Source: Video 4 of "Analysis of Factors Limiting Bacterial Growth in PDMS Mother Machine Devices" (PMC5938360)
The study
The authors grow E. coli in narrow dead-end channels moulded in PDMS, fed by medium flowing past the open end (a "mother machine"), and compare growth and cell dimensions across channel widths and lengths and with liquid culture.

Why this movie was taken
It accompanies the figure on 100 µm long channels (0.8 µm wide in that figure), used here without the bovine serum albumin (BSA) coating normally added to stop cells sticking. The cells are strain AJ5, carrying tagRFP-T in place of leuB, in M9 medium with glucose and casamino acids at 28°C. Images are composites: phase contrast in grey, cytoplasmic tagRFP-T fluorescence in red. Single panel, showing only part of the channel; the end visible at left is probably the closed end, though no label says so. The printed clock runs from 0 to 714 min; images in the figure are 6 min apart, but the file may skip some. Scale bar 5 µm.

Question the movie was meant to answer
How do the cells in this part of a long, uncoated channel behave over about 12 h, in growth, division, shape and position?

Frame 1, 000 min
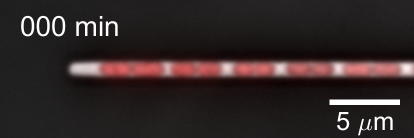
The system is a single file of rod-shaped *E. coli* confined in a narrow dead-end channel. Each rod lengthens by inserting new wall along its sides, then divides at midcell. Because growth behind pushes the cells ahead, the file normally moves toward the open end, where excess cells are washed away. Food must diffuse in from that end past every feeding neighbour, so cells deep in a 100 µm channel could run short. That may include leucine, which this strain probably cannot make without leuB and would take from the casamino acids. Without BSA, cells may also stick to the walls, resisting the push and perhaps building up compression. The movie tests how growth, division, shape and position hold up under both constraints.

At the start, the cells look intact and well filled with cytoplasmic tagRFP-T. Five bodies, roughly 3–4.5 µm long, each show a dimmer midpoint, narrowed in the close-up, so they are probably late in constriction or newly divided sister pairs. That suggests recent growth, though one frame gives no rate. Medium-filled gaps separate the bodies, and about 2 µm beside the probable closed end is empty, so the file is not yet tightly packed and cells here have room to elongate before pressing on one another.

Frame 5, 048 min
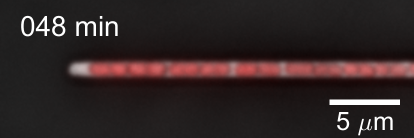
The cells are growing, but mostly by using up the free space between them rather than driving the file outward. The body nearest the probable closed end lengthens steadily from about 4.4 to 5.3 µm. It extends mainly backward, shrinking the empty pocket from about 2.2 to 1.5 µm. Its neighbour gains a similar fraction, and the short third body nearly a fifth. The other gaps narrow, yet their positions shift outward by only a few tenths of a micrometre.

With no neighbour behind it, the end body probably elongates in the direction of least resistance. Wall friction or adhesion may hinder outward movement, but open gaps could also explain why little push is transmitted yet.

Growth of about 18–25% in 48 min implies doubling times near 2.5–3.5 h, against about 72 min in the authors' liquid culture in the same medium. That fits nutrient limitation without proving it. No sisters clearly separate, but by the end faint bands appear at the quarter points of the first two bodies, where the next septa would form, although dividing nucleoids that exclude tagRFP-T could look the same.

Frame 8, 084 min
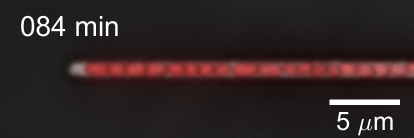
The cells are still elongating into the remaining space, but the end body has slowed. It lengthens from about 5.3 to 5.6 µm, only about 5% in 36 min, shrinking the pocket beside the probable closed end from 1.5 to about 1.2 µm. Its other end and the next two junctions barely shift outward, while the gaps on either side of the third body nearly close.

The file is therefore becoming continuous without yet moving as a unit. Wall adhesion or resistance from cells further out could hold it in place. The slowdown fits scarcer nutrients and, as contacts tighten, perhaps early mechanical loading.

The quarter bands in the first two bodies deepen until they match the midpoint bands, leaving four segments each of 1.2–1.5 µm. These may be new septa, suggesting division is outpacing elongation and yielding short cells, but nucleoids excluding tagRFP-T could look similar. With the phase contribution removed, tagRFP-T summed over the end body rises by about 13%, more than its length, so synthesis or chromophore maturation probably continues as elongation slows.

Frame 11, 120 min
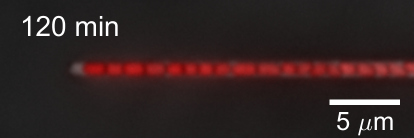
The cells near the probable closed end have almost stopped elongating and are not yet moving outward as a file. The end body gains only about 0.1–0.2 µm in 36 min, trimming the pocket from about 1.2 to 1.0 µm, while its junction with the next body and those further out stay nearly fixed. Limited nutrients are a plausible cause. Resistance from the packed neighbours and the wall could also hold the cells in place.

The dim bands persist, leaving segments of roughly 1.2–1.6 µm. Neighbouring segments also differ in tagRFP-T: the outermost segment of the end body stays dimmer than the one beyond it and the one behind it. Since a soluble protein evens out within seconds inside one cytoplasm, this favours septa, and so short separate cells, over nucleoid exclusion. Toward the open end, some boundaries between cells are becoming oblique, an early sign that cells there are being pushed out of line.

TagRFP-T summed over the end body rises by another 17% or so, well beyond its gain in length. Slower growth dilutes the protein less while synthesis or chromophore maturation continues.

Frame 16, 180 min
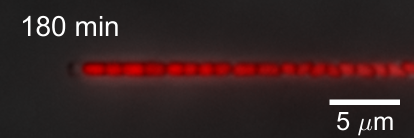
The cells nearest the probable closed end have almost stopped elongating, and the file is still not moving outward. Over 60 min the end body advances by at most about 0.1 µm into the pocket, close to what these images can resolve, while the junctions beyond it hold their positions. Some space, roughly 0.9 µm, still appears open beside it. Nutrient shortage is still a plausible cause, with resistance from the wall and the packed cells further out perhaps adding to the immobility.

No new division is clear. The segments keep their 1.2–1.6 µm lengths and their relative tagRFP-T levels, including the dimmer outermost segment of the end body, supporting short, separate cells.

TagRFP-T keeps accumulating: with the phase contribution removed, its sum over the end body rises by about a quarter, although that body barely grows. Synthesis or slow chromophore maturation therefore outlasts elongation. The phase image of the file darkens meanwhile. Another uncoated channel in the same study also looks dark whenever its file is tightly packed, so this probably accompanies packing rather than simple focus drift.

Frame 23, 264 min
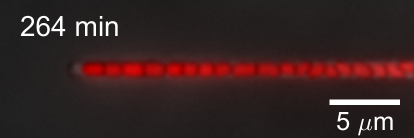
The outer part of the file is being squeezed sideways while the cells nearest the probable closed end stop growing lengthwise. Toward the open end, cell boundaries are oblique and irregular, and the file broadens from an apparent 0.93 to 1.00 µm, while its tagRFP-T per unit length rises. The cells there are probably still growing with no room ahead, so they tilt, overlap and push the soft PDMS walls apart. The authors likewise describe tilted cells and uneven broadening as pressure first builds in their long channels.

Further in, the end body's outer edge and the junctions hold their places to within about 0.1 µm, the pocket stays near 0.9 µm, and no segment visibly divides. Since 84 min was ample for measurable elongation at the early rate, this is a sustained arrest of elongation. TagRFP-T summed over the end body also levels off, so net accumulation has nearly stopped too. Food shortage and the mounting resistance of the file are both possible causes. The tagRFP-T-filled cells show no obvious lysis, so arrest is more likely than death, though fluorescence alone cannot prove viability.

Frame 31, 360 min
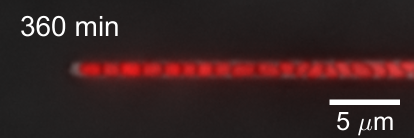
The file keeps building pressure: its outer part broadens further, from an apparent 1.00 to 1.06 µm, and the innermost cells are slowly pressed toward the probable closed end. The first four junctions creep inward by about 0.15–0.2 µm, those near the fifth and sixth cells by about 0.1 µm, and those beyond the seventh hardly move. A displacement that dies away along the file cannot be drift of the whole image, so these cells are very slowly lengthening or being squeezed into the remaining space.

Elongation is nevertheless close to arrested. At their starting rate the cells would have lengthened by nearly half in these 96 min, yet the segments keep their 1.2–1.6 µm lengths and their order, and none visibly divides or lyses. Differences in tagRFP-T between neighbours also persist, as expected if each is a separate cell with little turnover or dilution of its protein.

Toward the open end, the slanted cells become more oblique and overlap more. They are probably wedging diagonally as they grow against the immobile file and widen the channel around them, although no cell can be followed dividing there.

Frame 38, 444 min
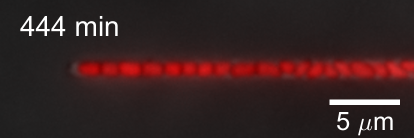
The visible cells remain almost fixed along the channel, but pressure in the file has not gone away. The segments near the probable closed end keep their order, with no clear division or lysis, and the first two creep inward by less than 0.1 µm. TagRFP-T summed over these cells is unchanged, so elongation and net protein accumulation are both nearly halted there.

The slanted cells toward the open end keep their places and their strongly oblique packing. Their part of the file broadens slightly again, from an apparent 1.06 to 1.09 µm, and its tagRFP-T per unit length edges up by a few per cent. Growth there therefore probably continues slowly, spent on widening the channel instead of moving the file. The change is small, but it continues the earlier trend and is larger than the scatter between successive frames.

The contrast along the file fits both possible limits: cells deep in the channel have less food, and they are wedged behind a packed file that cannot move. The sustained tagRFP-T signal indicates intact, protein-retaining cells, although it cannot show whether they could regrow.

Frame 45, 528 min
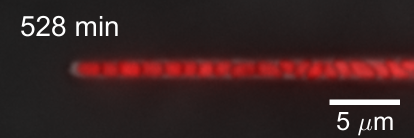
The file broadens again while its cells hold their places, so pressure is probably still rising. The outer, slanted part widens from an apparent 1.09 to 1.17 µm, and the middle of the visible file now widens too, from about 0.97 to 1.04 µm. The broadening persists when frames of similar phase brightness are compared, so it is not only a brighter outline. The slanted cells are probably growing sideways and toward the channel roof because the way ahead is blocked.

The inner file remains arrested lengthwise. The end body's edge, the junctions behind it and the small pocket beside the probable closed end stay put, with no clear division or lysis. Neighbouring cells keep their tagRFP-T differences, including the brighter third cell, and their summed signal does not increase, so they are still intact compartments that neither mix nor noticeably dilute their protein.

The short segments resemble starved E. coli in other work, where division already under way is completed although further growth is blocked, leaving small cells [PMC4717247]. That could explain the early septation here, although nutrient levels were not measured and mechanical blockage could also have slowed elongation.

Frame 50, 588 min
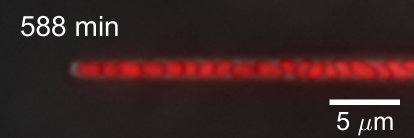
The file is still packed and distended for another hour, but its broadening has nearly levelled off. The outer part stays at an apparent 1.15–1.18 µm, about 0.25 µm wider than when the cells first packed together, and the inner part at about 1.0 µm. The end body's edge and the junctions behind it hold their places, no cell clearly divides or lyses, and the slanted cells keep their arrangement. The cells and the stretched PDMS may be approaching a balance in which pressure opposes further growth.

A standing food shortage could act at the same time. Small nutrients cross 100 µm of open medium in roughly ten seconds, but feeding cells nearer the mouth can strip them out continuously while their bodies narrow the path. Oxygen is a less likely limit because PDMS is permeable to it, although neither was measured here.

Only about 0.6 µm remains beside the end body, and part of that may be a phase halo, so it is no proof that the cells are unloaded. The gradient in width, greatest toward the open end, suggests that the pressure arises mainly among the better-fed outer cells and is passed inward only partly through wall friction.

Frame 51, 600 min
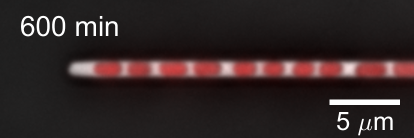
The packed file abruptly loosens, narrows and slides toward the open end, ending hours of near-immobility. The end cell retreats about 1.2 µm, while medium-filled gaps of roughly 0.4–1 µm open between its neighbours. If the order is unchanged, as the brighter third cell suggests, that cell moves about 3 µm and the ninth about 9 µm. Displacement growing with distance from the closed end indicates expansion of the whole file, far too large for growth in 12 min. The slanted cells have left the visible segment or realigned.

The file's apparent width falls from 1.18 µm in its outer part and 1.0 µm further in to a uniform 0.90–0.92 µm. Stretched PDMS walls springing back as cells escape would do this, so release of a jam nearer the mouth is the likeliest cause. A pressure change in the feeding flow could have triggered it. Several cells look longer, about 1.5–2 µm, as expected if they regain a slimmer shape, but clearer boundaries and less overlap could contribute.

The cells look paler, yet tagRFP-T summed over the four innermost is unchanged within about 5%. They have probably kept their protein, now spread over a longer, thinner file. The release also exposes separate cells, with wider gaps between groups of four, confirming the earlier divisions.

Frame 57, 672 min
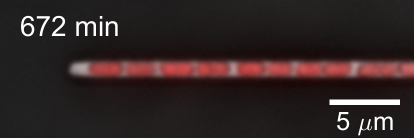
The cells have resumed growth after release of the jam, showing that the long arrest was reversible. The end cell lengthens by about 0.4–0.5 µm, roughly a quarter, extending back into the pocket beside the probable closed end, which shrinks from roughly 1.7 to 1.35 µm. Most visible neighbours gain a quarter to a third, and their gaps narrow. The steady advance over an hour is too slow for elastic recovery, and tagRFP-T summed over the four innermost cells rises by nearly a tenth. The file's width stays close to its relaxed value.

The fifth to ninth cells shift about 0.4–0.5 µm outward only in the first 12 min, the tail of the release. After that their junctions stay nearly still, so growth is again taken up by the gaps rather than by moving the file.

Loosening has probably restored both room and food: fewer crowded bodies let more nutrients diffuse inward. Pressure relief alone could also explain regrowth, and the movie cannot separate the two. The implied doubling time of roughly 3–4 h is still slow, as at the start.

The ninth cell develops a dim midpoint, perhaps a new septum, and the third and fourth begin to show fainter ones, but no sisters clearly separate. If growth continues, closing gaps could recreate the jam.

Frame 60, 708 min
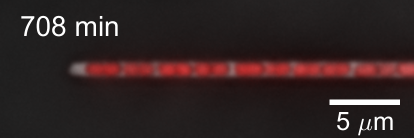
The cells probably keep growing, but more slowly, and the file now shifts slightly inward. The end cell's inner edge advances steadily toward the fixed, probable closed end, shrinking the pocket from about 1.35 to 1.15 µm. Roughly half of this is displacement, because the junctions further out also move inward by about 0.1–0.2 µm. True elongation of this and neighbouring cells is only about 3–8% in 36 min, and fading phase edges leave even that uncertain.

The inward shift suggests that cells further out push against resistance toward the mouth, so growth takes up the remaining dead-end space. That would fit the start of another jam, but several gaps remain open and the file has not begun to broaden, so strong pressure is unlikely yet. Limited food could equally slow the cells.

The ninth cell keeps its dim midpoint, and the second, third and fourth now show clearer bands. These may be septa preparing short daughters or nucleoids excluding tagRFP-T; no sisters separate. TagRFP-T summed over the innermost cells still rises after the phase contribution is removed, so protein or mature chromophore continues to accumulate.

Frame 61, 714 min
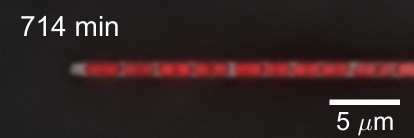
The cells show no resolvable change in these last 6 min, which says little about their growth: even at the 3–4 h doubling time estimated after the release, a 2.4 µm cell would gain only about 0.04–0.06 µm. The end cell, its roughly 1.1 µm pocket and the junctions beyond it hold their places within about 0.1 µm. The dim midpoints persist without sisters separating, and the wider gaps, such as those beyond the fourth and eighth cells, stay open. The movie therefore ends before showing whether the file jams again.

Over the 12 h, these cells grew slowly, split into short cells and packed tight. Those near the closed end stopped elongating for hours while the file, especially further out, swelled sideways. It then released, narrowed and regrew. Arrest was therefore a reversible state, as expected if pressure, scarce food or both limit cells deep in a long channel. Wall adhesion may have added resistance, but a BSA-coated 100 µm channel in the same study also packs, broadens and later loosens, so a missing coating is not required for pressure to build.

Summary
In this dead-end channel, *E. coli* rods elongate and divide in single file, fed from the open end, and growth can clear excess cells only if the file slides outward. From 0 to about 84 min, the cells grew slowly (initial doubling time near 2.5–3.5 h, against about 72 min in the authors' liquid culture) and mostly used up the gaps between them. By 120 min, the first two bodies had probably split into eight short cells, about 1.2–1.6 µm each, and elongation had nearly stopped. The inner cells then kept their order and tagRFP-T differences until 588 min without clear division or lysis, creeping toward the closed end by only a few tenths of a micrometre. Meanwhile the packed file broadened, most toward the open end, from an apparent 0.92 to 1.18 µm, as cells there tilted and overlapped. This is the mark of pressure building in the soft channel.

Between 588 and 600 min, the file abruptly narrowed to about 0.9 µm throughout and spread toward the open end, probably because a jam near the mouth gave way. The cells then lengthened again by a quarter to a third in 72 min, with growth apparently slowing after 672 min. Their arrest was therefore reversible.

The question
The movie answers most of this. It clearly shows slow early growth (0–84 min), hours of near-immobility (about 120–588 min) with progressive broadening and tilting, sudden outward displacement and narrowing (600 min), and regrowth (600–672 min). Division is less direct: bands appear faintly by 48 min and deepen by 84–120 min, but the cells separate visibly only at 600 min, and no complete division is followed after release.

The broadening and recoil show that the cells were compressed. They do not show that pressure alone stopped growth: elongation had slowed before the broadening was clear, and nutrients were not measured. The mouth is out of view. A BSA-coated long channel in the same study also packs, broadens and loosens, so pressure can build with the coating. How far its absence worsened the jam here cannot be judged.

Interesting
First, division apparently outpaced growth. At 600 min, the widest gaps set off two groups of four cells, and the next widest divide each group into pairs, as expected if each original body divided twice. Counting the dim midpoints at the start as divisions already under way, cell number probably doubled while length rose by roughly a third, as in starvation. Confidence is fairly high; membrane and DNA dyes could date septation and chromosome segregation.

Second, the file swelled sideways for hours and recoiled within 12 min. Two other uncoated channels from the study broaden and collapse repeatedly, and this movie's opening, with a narrow file and open gaps, resembles the state after release. It may therefore begin just after an earlier one. Confidence is high for broadening and recoil, moderate for jamming near the mouth, low for what triggers release. Imaging the whole channel every second while recording flow pressure, in coated and uncoated channels, would test this.

Third, protein content follows the same stages. With the phase contribution removed, tagRFP-T summed over the four innermost cells nearly doubled by 180 min, stayed flat until 588 min, was retained through the release and rose by about a quarter by 714 min. Slow chromophore maturation could delay this record of synthesis. Brighter and dimmer neighbours, notably the bright third cell, kept their differences throughout. Confidence is moderate, because these are display images. Fluorescence-only imaging with a second reporter would help.

